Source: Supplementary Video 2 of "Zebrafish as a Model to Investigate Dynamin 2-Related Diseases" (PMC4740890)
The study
The authors use zebrafish to study dynamin-2, a GTPase that mediates membrane fission and whose human gene, DNM2, is mutated in a centronuclear myopathy and in a form of Charcot-Marie-Tooth neuropathy. They block the zebrafish gene dnm2a with morpholinos, and separately inject mutated human DNM2 mRNAs, then examine movement, muscle and motor neurons.

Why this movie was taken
It is one of three touch-test movies at 3 days post fertilization (dpf). The animal here was injected with ATGdnm2a-MO, a morpholino against the start site of dnm2a (dose given for the main experiments: 0.64 pmol/embryo). The test used animals with completely formed somites. A needle gently touches the tail and the reaction is watched; wild-type larvae at this stage swim away. The companion movies show a standard control morpholino and a second dnm2a morpholino. The view is a single panel without a described fluorescent marker; no clock or scale bar is visible in the frames supplied, and frame interval and scale are not stated.

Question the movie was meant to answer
How does a 3 dpf animal injected with ATGdnm2a-MO respond to touch?

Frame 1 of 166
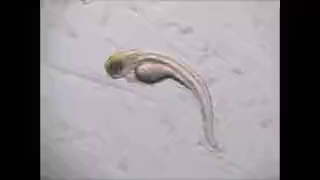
The system is the touch-escape circuit of a 3 dpf zebrafish larva, now at rest before any contact. In zebrafish generally, a touch on the tail excites sensory endings in the skin (Rohon-Beard neurons, increasingly joined by dorsal root ganglion neurons). Their signal drives spinal interneurons and hindbrain reticulospinal cells, motor neurons release acetylcholine onto the myotomes, and alternating left-right contractions bend the body and propel it away.

Dynamin-2 could matter at several of these steps. It cuts endocytic vesicles from membranes and, in muscle, is linked to the T-tubules that carry excitation to calcium release. ATGdnm2a-MO should block translation of dnm2a, so the touch asks whether the whole chain still produces swimming; a failure alone would not say which link broke.

The larva lies on its side, with its eye, a large yolk and its tapering extension, and a full-length trunk and tail all formed. Its body axis bows strongly toward the belly, where a wild-type larva of this age is nearly straight. This probably reflects abnormal axial development or muscle, although one frame cannot exclude a held contraction, and morpholino toxicity could also curve the body. No needle is visible, so its responsiveness is still untested.

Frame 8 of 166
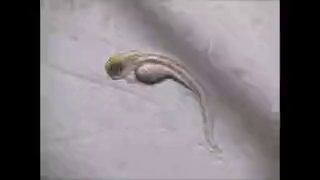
The touch circuit is still at rest: the larva makes no movement of its own as a broad, out-of-focus shadow, probably the needle or the hand holding it, sweeps in from the dorsal side and comes to lie along the trunk. The head, yolk and tail tip keep their positions, and the trunk and tail only seem thinner because the shadow hides their dorsal edge, so the myotomes have not contracted.

This stillness says little about dnm2a. No contact with the skin is visible, so the touch-sensing neurons have probably not been driven. Responses to a passing shadow are only beginning to appear at about 3 dpf in zebrafish, so even a healthy larva might ignore it.

The bend toward the belly is unchanged. That fits a fixed deformity of the body axis better than a brief contraction, though these few frames cannot rule out sustained muscle tone.

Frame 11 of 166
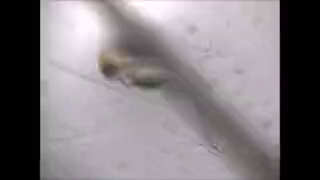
The larva shows no secure movement yet, although its image changes when the shadow sweeps over the trunk and tail. The head and yolk blur and seem to shift headward, but the eye shifts about twice as far as the yolk, so they look farther apart, and the dish scratch beside the head is displaced too, while marks farther off stay put. A muscle contraction could not move the dish, so most of this is probably bending of light where the needle or hand disturbs the water surface.

A real movement is not excluded. Water pushed ahead of the needle may have nudged the body, or skin sensory neurons may have fired and the myotomes begun to contract, since in zebrafish an escape bend starts within tens of milliseconds of touch. The trunk and most of the tail, where a contraction would show, are hidden, and no contact point is visible.

Even taken at face value the shift is only a fraction of a head length, so this is not swimming. Continued bending or travel once the needle withdraws would point to active contraction.

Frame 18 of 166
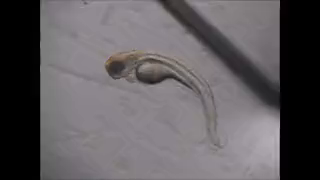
The touch-escape circuit still shows no swimming. With the view clear again, the larva lies on its side in the same place, and its trunk and tail follow the same smooth curve toward the belly. The needle is now distinct on the dorsal side, separated from the skin by open water, so a touch on the tail has yet to be seen.

The head and yolk are back at their starting positions and spacing, and the nearby scratch on the dish is back too, as expected if the earlier headward shift was bending of light at a disturbed water surface. The hind trunk and tail look slightly displaced dorsally, but the dish beside them looks shifted in the same direction, so this too may be partly optical. A brief twitch cannot be excluded, because the picture was almost frozen before clearing abruptly.

The persistence of the bend favours an axial or muscle deformity over a passing contraction. Whether the larva can feel touch or generate force remains untested.

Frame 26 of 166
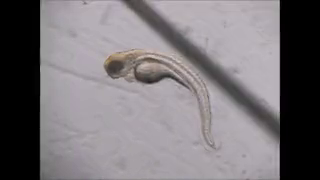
The larva still makes no escape, although the needle now lies almost against the dorsal edge of its mid-trunk. The head and yolk stay nearly in place, while the hind trunk and tail sit slightly farther from the needle, toward the belly side. This small, one-way offset is not an alternating swim stroke. It mostly brings the tail back toward where it lay before the needle arrived, and the dish beside the tail shifts the same way, so bending of light at the water surface probably explains much of it. A light nudge or weak contraction is not needed, though neither can be excluded.

The needle is out of focus and probably above the larva, so contact with the skin cannot be confirmed and a touch response cannot yet be scored. The clearer view shows repeated texture along the trunk, consistent with segmented myotomes. Muscle blocks therefore seem to have formed, but their shape says nothing about whether excitation reaches the contractile machinery. The ventral curvature persists.

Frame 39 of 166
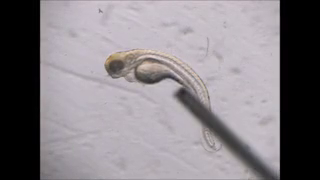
The larva still makes no escape, even though the needle now crosses its hind trunk and tail, the region the test is meant to stimulate. The needle first draws away on the dorsal side, then within a couple of frames lies across the tail, with its tip just beyond the ventral edge. Through all of this the head, yolk and tail tip stay essentially in place, with no bend or coil in the visible parts of the body.

Overlap is not proof of contact, because the needle may be above the skin, and it hides the stretch where a small contraction would show. If it is touching, mechanosensory neurons should already be firing, and the lack of movement would be an early sign of a failed response. The next frames should decide.

The posture did not relax when the needle withdrew, making the earlier tail offset less likely to be a brief contraction. The segmented myotomes are now clearer, so gross muscle patterning has proceeded despite the curved axis.

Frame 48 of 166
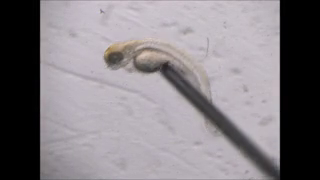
The larva is now very probably being touched, and its first clear displacement looks more like a passive push than an escape. It stays still while the needle slides over its hind trunk toward the rear of the yolk. Then, in one step, the needle sharpens as if lowered to the larva's level and advances dorsally, and head and yolk move dorsally by about 5-6% of body length, while marks on the dish stay put. The body keeps its ventral curve, as expected of something shoved from the belly side.

An active component is not excluded. The trunk and tail are smeared while the needle's edge and the head stay fairly crisp, so the trunk was moving relative to both: it may be bending over the needle, or its myotomes may be contracting. Escape bends are left-right, so in a larva lying on its side they would show mainly as foreshortening or rolling, and the tail is too blurred and hidden to judge.

The stillness in my last note should not count as a failed response, because the blurred needle was probably still above the skin. With skin sensory neurons now likely stimulated, continued movement without the needle would indicate muscle contraction.

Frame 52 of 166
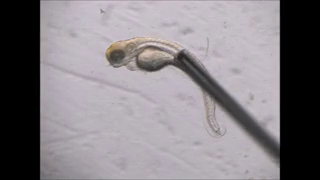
The larva stays where the needle has pushed it and makes no visible escape as the needle tip crosses from the rear of the yolk onto its mid-trunk. After a small initial settling tailward as its image sharpens, the head, yolk and tail fin hold still, even as the needle then moves dorsally. The head and yolk remain about 6-7% of body length dorsal of where they first lay, against unmoved dish marks, so the earlier shift was a real displacement. A loose particle near the tail drifts meanwhile, so the needle may be stirring the water.

The trunk does not travel further with the needle, so the needle is probably now sliding over or just above the skin. After a real push, skin sensory endings have probably been stimulated, and sensory, central, synaptic or muscle failure could each explain the lack of escape; the touch may also have been too light, and a small contraction could still hide beneath the needle.

The sharper view shows regular myotomes along the curved trunk and a clear bulge around the heart, possibly mild pericardial swelling. If so, poor general health or morpholino toxicity could also weaken movement.

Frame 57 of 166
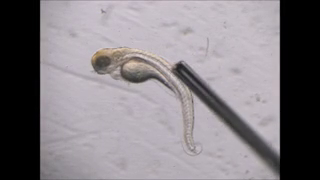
The larva has now almost certainly been touched, and it moves mainly as a passive body, not as a swimmer. It lies still while the needle draws dorsally. Then, in one step, the needle sharpens, comes to lie against the dorsal flank of the mid-trunk and moves ventrally. The whole larva shifts away from it, toward its belly and headward, while the dish marks stay fixed.

The tail travels farther than the head, but the distance from eye to tail tip and the ventral curve are nearly unchanged. This is mostly a slide with a slight pivot, as expected from a push behind the centre of mass. Myotome contraction would more likely change the body's shape, although a brief twitch could fall within the abrupt step or be foreshortened in this side view.

Skin sensory endings on the trunk have therefore probably been stimulated without launching a visible escape bend so far. The larva still lies beside the needle, so a delayed response remains possible, and the failing link remains unknown.

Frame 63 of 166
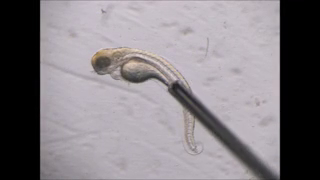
The larva launches no escape after the probable touch, and the delayed response I left open has not appeared. As the needle lifts off the dorsal flank, the whole trunk and tail come into clear view. They hold the same ventral curve in both separate views before the needle is back across the body, with no coil, alternating bend or travel. The tail settles only very slightly dorsally, more like passive relaxation or a small optical shift than a swim stroke.

This strengthens the reading of the earlier displacement as a push. With so few separate views a twitch could be missed, but an escape swim would have carried the body away. If the skin endings did fire, the signal either stopped before the myotomes or produced too little force to see; the movie cannot say which.

The needle then returns across the hind trunk, reaching the ventral edge behind the yolk extension. The body does not move with it, so the needle is probably passing above the skin, and this pass is not a secure second touch.

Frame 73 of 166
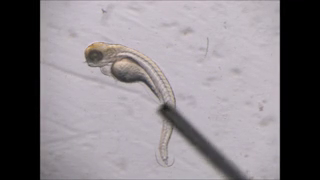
The larva has very probably been touched again, and again it is turned by the needle without answering with a swim. It lies motionless at first, then in one abrupt step it has swung away from a needle now sharp against the dorsal flank of its hind trunk. The tail travels far toward the belly side, about three times as far as the head, yet the eye-to-tail distance is almost unchanged. That is largely a pivot, as expected from a push well behind the centre of mass.

The tail end has lost some of its hook. A weak contraction could have done this within the step, but the new posture persists once the needle lifts clear, so a slight roll or passive bending is more likely.

With the needle withdrawn, no coil, tail beat or travel follows. Another failure makes a chance lapse less likely, but does not separate sensory, synaptic and muscle defects. The visible chevron-shaped myotomes show that muscle segments formed, not that they contract normally. The needle finally crosses the hind trunk out of focus, probably above the skin.

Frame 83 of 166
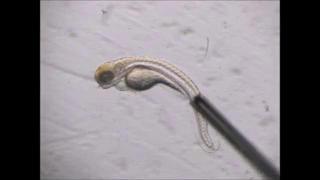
The larva is now very probably being dragged by the needle, and it still produces no recognisable swim. It lies still while the needle sharpens across its hind trunk and reaches past the ventral edge. The needle then moves back dorsally and the body follows over three successive steps, slightly at first, then by its largest move, then a little more: the tail swings dorsally and the head shifts tailward and toward the belly. Eye-to-tail distance hardly changes, so this is mainly a pivot with a slide, in the opposite direction to the last push. A body that follows the needle this gradually, whichever way it moves, looks mechanically passive.

An active twitch remains possible here. The tail briefly disappears, hidden beneath the needle or lost to motion blur, and reappears with its end curved dorsally. Muscle could have bent it, but so could trailing through the water.

The skin endings have probably been stimulated again, more strongly than before. The larva has been displaced but has not swum clear of the needle, which favours a weak or absent motor output without locating the fault.

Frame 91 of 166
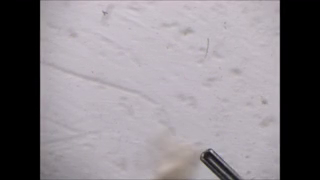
The larva very probably produces its first strong motor response, bursting away just after the needle presses on its tail. It stays still and keeps its ventral curve as the needle slides tailward, then sharpens over the tail end. In the next step the head, yolk and trunk are gone from their place, leaving only a pale smear beyond the former tail position, while the dish marks stay fixed.

The needle tip has barely shifted, yet the body has travelled a large part of its length, so active contraction explains this better than a push. A quick flick of the needle between frames remains possible, and the blur hides any coil or tail beat.

If the movement is active, sensory, synaptic and muscle steps must all work at least partly, so my leaning toward weak or absent motor output was too strong. Earlier touches were perhaps too light, or the response threshold is raised. One burst does not establish normal, sustained swimming.

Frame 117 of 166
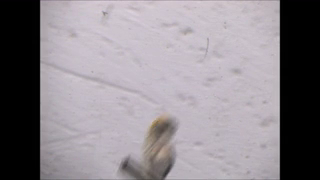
The larva swims right out of view after the tail touch and then returns head first. In one view no part of it can be seen; in the next its head is back, about half a body length from where its tail had been and pointing a new way, with the trunk beyond the edge. The needle is withdrawing on the other side, so a shove does not explain the return. Active muscle contraction with a turn is the best reading, though the stroke itself is never seen.

The head is at first strongly blurred while the dish is sharp, then clears step by step until both eyes show symmetrically. The larva was therefore probably off the dish floor, belly down, and sinking. It keeps moving sideways by a similar small amount at each fresh view, so it has not stopped; gliding, stirred water or hidden tail beats could each do this. The touch-to-muscle chain must work at least partly, but how long the swim lasted cannot be told.

The larva next rolls partly onto its side, with no needle visible, as a larva might once it stops stabilising itself. The needle then appears against its trunk and the body blurs, so what follows is not secure evidence of a second active response.

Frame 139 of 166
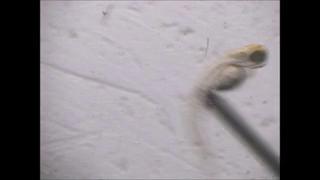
The larva is again mostly moved by the needle, and no second clear escape can be identified. It first shifts headward together with the needle lying across its trunk, as expected of a body being carried. The apparent stillness that follows is not a motor pause: even the motion blur stays frozen, so the recording has probably stalled. The larva then appears well away on its belly side, sharp and in its usual ventral curve; dragging or a short swim during the unseen time could both have put it there.

Finally the needle advances against the ventral side behind the yolk. The trunk gives way dorsally and folds around the tip, while the head turns but barely travels. That looks like passive bending, although the heavily blurred tail could include a contraction.

The stall hides what happened between the carried and the resting posture, so nothing can be said about a response in that gap. The regular myotomes confirm preserved segmentation, not normal force.

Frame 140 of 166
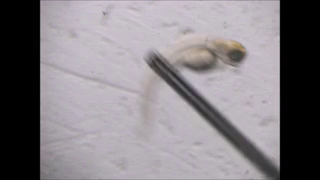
The larva is carried along by the needle, with no escape of its own visible. In a single step the needle drives on dorsally across the hind trunk, just behind the yolk, and the whole body goes with it. The tail travels roughly as far as the needle tip, the yolk less, and the head least, while the dish marks stay put. The larva thus moves partly tail-first, in the direction of the push, whereas a swim would normally drive it headward. The fold around the needle opens slightly, but the tail still hangs toward the belly, as expected of a flexible body hooked and dragged behind its centre of mass.

Stimulation of the skin endings is very probably strong here, so the lack of a recognisable swim again favours a weak or poorly triggered motor output. The tail is too blurred, and the step too abrupt, to exclude an added contraction. What the larva does once the needle lets go will be more telling.

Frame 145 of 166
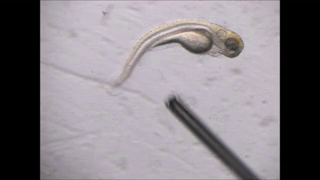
The larva springs back to its usual ventral curve as the needle lifts, and does not swim away. The image, including its motion blur, hardly changes at first, so this is a repeated picture rather than stillness. Then, in one step, the fold behind the yolk is gone while the needle, now blurred and probably lifting, still overlaps the ventral edge: the tail has swung dorsally and tailward, and the head and yolk have shifted a little dorsally, in the direction of the last push. Passive unfolding, with the notochord and trunk tissues acting as a spring, would explain this; a muscle contraction within the unseen time could have added to it.

The needle then withdraws. The hind trunk and tail creep a little further the same way, by clearly less than before, while the head barely moves. A one-way movement that dies away fits elastic recoil better than a tail beat, which would reverse, and there is no coil or travel.

Not swimming after such strong handling supports weak or poorly triggered motor output, though only two separate views follow the unfolding. Return to the same curve after forced bending also favours a fixed axial deformity over a brief contraction.

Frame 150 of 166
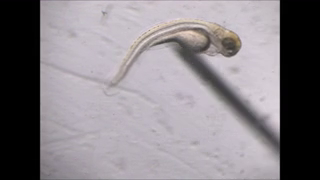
The larva stays where it was released and still does not swim, so the lack of escape after strong handling now extends a little further, though an almost frozen stretch at the start hides how much time passed.

As the needle draws farther away and blurs, the tail end shifts slightly tailward and its fin comes into focus, while the head hardly moves. A small shift of the whole body in the same direction follows. This drift is one-way, with no coil or return stroke, and runs opposite to the headward thrust of a swim. It is probably the last of the passive recoil and settling, perhaps with some distortion at the water surface; a very weak contraction cannot be excluded.

In the final step, the needle returns, out of focus, over the rear of the yolk. The yolk and trunk are not indented or pushed dorsally, so the needle is probably still above the skin, and the stillness beneath it is not yet another failed response.

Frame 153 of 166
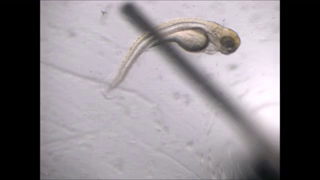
The larva again launches no escape as the needle sweeps across the rear yolk and trunk, but this pass was probably not a firm touch. The picture is almost frozen until the last step, when the needle has crossed the trunk just behind the main yolk, with its tip well beyond the dorsal edge. The body has not been carried with it as it was when hooked, and the yolk, now uncovered, is rounded and undented, so the blurred needle is most likely above the skin. The skin sensory endings may therefore have felt little more than moving water.

The head sits slightly more dorsally, and the tail tip slightly farther tailward and ventrally. A weak contraction or passive settling could do this, but nearby marks on the dish also shift a little, so bending of light at a disturbed water surface may explain much of it. No coil or travel accompanies the change, and the ventral curve persists, so this adds little evidence about motor failure.

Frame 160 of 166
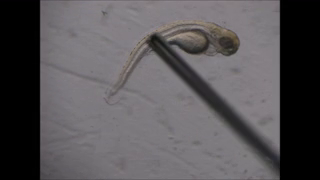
The larva probably receives another touch on the trunk, but makes no visible escape by the time of this frame. The picture is almost frozen until the last step, so the earlier stillness does not count as a motor pause. The needle has then drawn back ventrally and sharpened, with its tip over the trunk just behind the main yolk, as if lowered to the larva's level. Skin sensory endings there may be stimulated, although the trunk is not folded or dragged as it was when hooked.

The hind trunk behind the needle sits ventrally by about 3% of body length and the tail end follows, while the head and yolk move much less and the dish marks hardly shift. The body has thus pivoted or bent very slightly toward the belly about the needle tip, in the direction the needle moved. A nudge explains this better than swimming, since there is no coil or headward travel; a weak contraction cannot be excluded from one view.

With only one fresh view since the needle came down, this is not yet another failed response. The ventral curve again persists, as expected of a fixed axial deformity.

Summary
In zebrafish generally, touch excites sensory neurons in the skin, spinal and hindbrain circuits relay the signal, and motor neurons make the myotomes contract alternately to drive swimming. No time scale is given, so times are frame numbers; only about 49 of the 166 frames are separate pictures, so stillness between them is not evidence. The larva begins at rest, curved toward its belly (frame 1). Early needle passes, including the one across the tail at 39, were probably above the skin. Probable contacts at 48, 57, 68 and 79-83 pushed or dragged the body with its length largely unchanged, and no recognisable swim followed. At 88-91, pressure on the tail end was followed by an abrupt departure: the larva was out of view at 93 and back head first at 95, still moving, belly down, through 102, and partly on its side at 109. It was later folded around the needle (139) and dragged (140), then sprang back to its curve without swimming away (143-150). A last probable touch at 160 has no visible escape by that frame.

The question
The movie answers partly. This larva responds poorly but is not unresponsive: several probable touches to the trunk only moved it passively, most clearly at 57-63, 68-71 and 143-150, yet a tail touch launched what is best explained as an active swim. The sensory-to-muscle chain therefore works at least partly, with a raised threshold or unreliable triggering; how long the swim lasted is hidden beyond the view. In the companion movies, the control larva, nearly straight, was gone in one step once the needle came into focus on its trunk, and did not reappear; the second-morpholino larva was first nudged without swimming, then swam off. In earlier work, knocking down one of the two zebrafish dynamin-2 genes left 87% of 3 dpf larvae without a response to tail taps, against 4% of controls (PMC3572173). The movie cannot locate the weakness in sensation, circuit, synapse or muscle, and one larva per condition cannot prove that loss of dnm2a is the cause.

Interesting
First, the ventral curve returns after forced folding (139-145), and the control is nearly straight. This suggests a fixed axial deformity that could itself hinder swimming; I am fairly confident of the curve, not its cause. Imaging notochord and muscle under anaesthesia, with rescue by morpholino-resistant dnm2a mRNA and a genetic mutant, would test this.

Second, regular myotomes (39, 73) accompany weak movement, and the only probable swim followed tail-end pressure. The defect may lie after segmentation, in T-tubules or synapses, or the touch threshold may be raised; a human DNM2 mutation does disturb T-tubule junctions and excitation-contraction coupling in zebrafish (PMC3882057), but that is not the same as losing dnm2a. Confidence is low. Calibrated touches at set sites with high-speed video, motor-nerve and muscle recordings, calcium imaging and electron microscopy of T-tubules could separate these.

Third, the region around the heart bulges and the yolk looks large (39, 160). This could mean mild pericardial oedema, delayed growth or morpholino toxicity; confidence is low to moderate. Heart rate, blood flow, and pericardial and yolk areas could be compared with stage-matched controls, p53-deficient embryos and mutants.

